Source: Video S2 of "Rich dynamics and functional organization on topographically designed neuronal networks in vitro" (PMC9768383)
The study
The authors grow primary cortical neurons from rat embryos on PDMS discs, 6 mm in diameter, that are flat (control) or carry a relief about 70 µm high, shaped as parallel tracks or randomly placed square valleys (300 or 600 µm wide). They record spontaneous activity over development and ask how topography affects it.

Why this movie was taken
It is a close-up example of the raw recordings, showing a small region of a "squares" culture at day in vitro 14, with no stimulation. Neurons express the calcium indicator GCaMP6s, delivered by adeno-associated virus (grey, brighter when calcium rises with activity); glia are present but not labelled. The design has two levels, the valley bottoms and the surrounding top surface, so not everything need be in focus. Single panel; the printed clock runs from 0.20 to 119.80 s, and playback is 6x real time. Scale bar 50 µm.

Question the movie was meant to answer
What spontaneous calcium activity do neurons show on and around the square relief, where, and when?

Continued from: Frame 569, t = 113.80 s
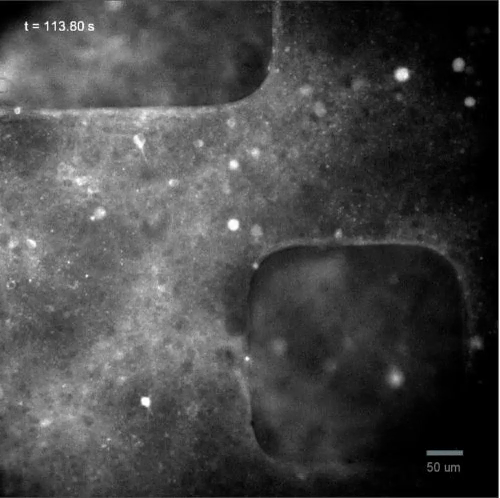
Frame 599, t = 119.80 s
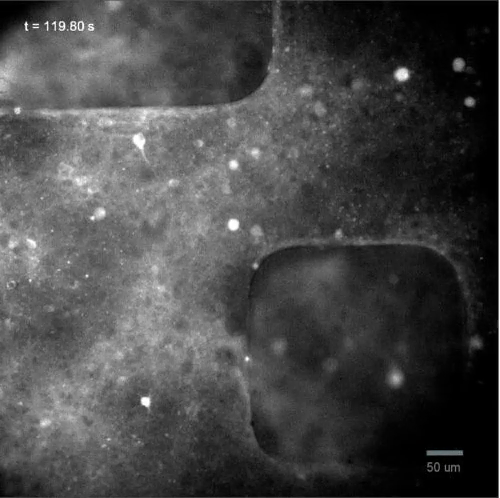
The tapering neuron fires strongly with a small group, without igniting the network, about 9 s after the twelfth burst. It is at rest at 114.8 s, but from 115.0 to 115.8 s calcium fills its soma, a straight process roughly 160 µm long and a second one running beside the upper valley's edge, much as at 19.0 s. About 14 somata brighten in all, including a small branching cell near the upper valley's corner, cells at the edge of the lower plateau and one discrete cell on the upper valley's floor. About half of them also fired at 19.0 s, so shared input or direct connections, probably crossing the relief, are likely. The neuropil rises only slightly, the lower floor stays quiet, and most companions fade within a second or two.

Calcium again clears from the thin distal neurites first, while the soma still glows at 119.8 s. This strong response shows that the neuron's modest part in the twelfth burst did not reflect poor sensor expression; it probably received weaker input then.

The recording ends with bursts irregular in timing but built from a few recurring sets of neurons, most of them joining both levels, and with small-group firing that often fails to spread.

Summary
This rat cortical network fires spontaneous bursts from a few recurring, nearly separate sets of neurons, with small-group firing between them. Spikes let calcium in, and GCaMP6s reports it. Recurrent excitation probably spreads each burst within a set; inhibition, synaptic depression and after-hyperpolarization probably help to end it.

I counted twelve bursts in 120 s, starting near 7.2, 13.2, 22.8, 27.6, 37.0, 44.6, 58.6, 64.4, 69.0, 77.6, 99.2 and 106.4 s, with gaps of about 5 to 22 s. A first set fires at 7, 23, 37 and 99 s; a second at 13, 59 and 64 s, and partly at 23 s; at 106 s the second leads the first by about 0.2 s. A third set fires at 69 s and leads the large bursts at 28 and 78 s. Those two, and 44.6 s, recruit one large set. The first and second bursts share only about 3 of 35 somata, and the large bursts almost none of either. Calcium cleared from neuropil (half-time about 1 s) before somata (1.4 to 1.8 s).

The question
The movie answers well for what, where and when. Neurons show isolated transients (10.2 and 49.6 s; a process at 87.5 s), small co-activations (4, 19, 93 and 115 s) and irregular population bursts. Neurons on the valley floors fire with plateau cells in most of these: discrete upper-floor cells in all the sets, a particular lower-floor cell with the first set, and many floor cells in the large bursts. Two lower-floor cells also fire alone at 53.2 s. So the relief does not isolate the levels, and the sets are not simply plateau against valley.

Relative activity rates remain open, because the floors are out of focus. Which level leads is unresolved, and without a flat control, the movie cannot show topography's effect.

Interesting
1. The sets keep most of their members over 90 s, yet exclude one another's cells although they lie intermingled. Repeating burst patterns from sub-populations are known in dissociated rat cortical cultures (PMC4815764). Separate synaptic communities are my guess; mutual inhibition is an alternative. I am confident of the sets, not of their cause. Low-dose GABA-A blockade and paired recording within and between sets would separate these.

2. The third set precedes two large bursts but failed to ignite the large set after 69 s and was not needed at 44.6 s. One branching neuron on the lower plateau is consistently early in it, as another below the upper valley is in the first set. They may be leaders, or simply brighter. Faster two-plane imaging, then optogenetic activation or silencing, would test this.

3. Pauses do not follow burst size simply: the large bursts preceded gaps of about 9, 14 and 22 s, and smaller ones up to about 10 s. When two sets joined at 106 s, the neuropil signal roughly doubled, so burst size there reflects which sets are recruited. Confidence is moderate with twelve bursts; longer recordings would help.

4. Several compact, very bright cells stay constant from 0.20 to 119.80 s through every burst. They may be calcium-overloaded or overexpressing, though display saturation could hide small changes. Unsaturated imaging, a viability dye and neuronal marker staining would separate these options.

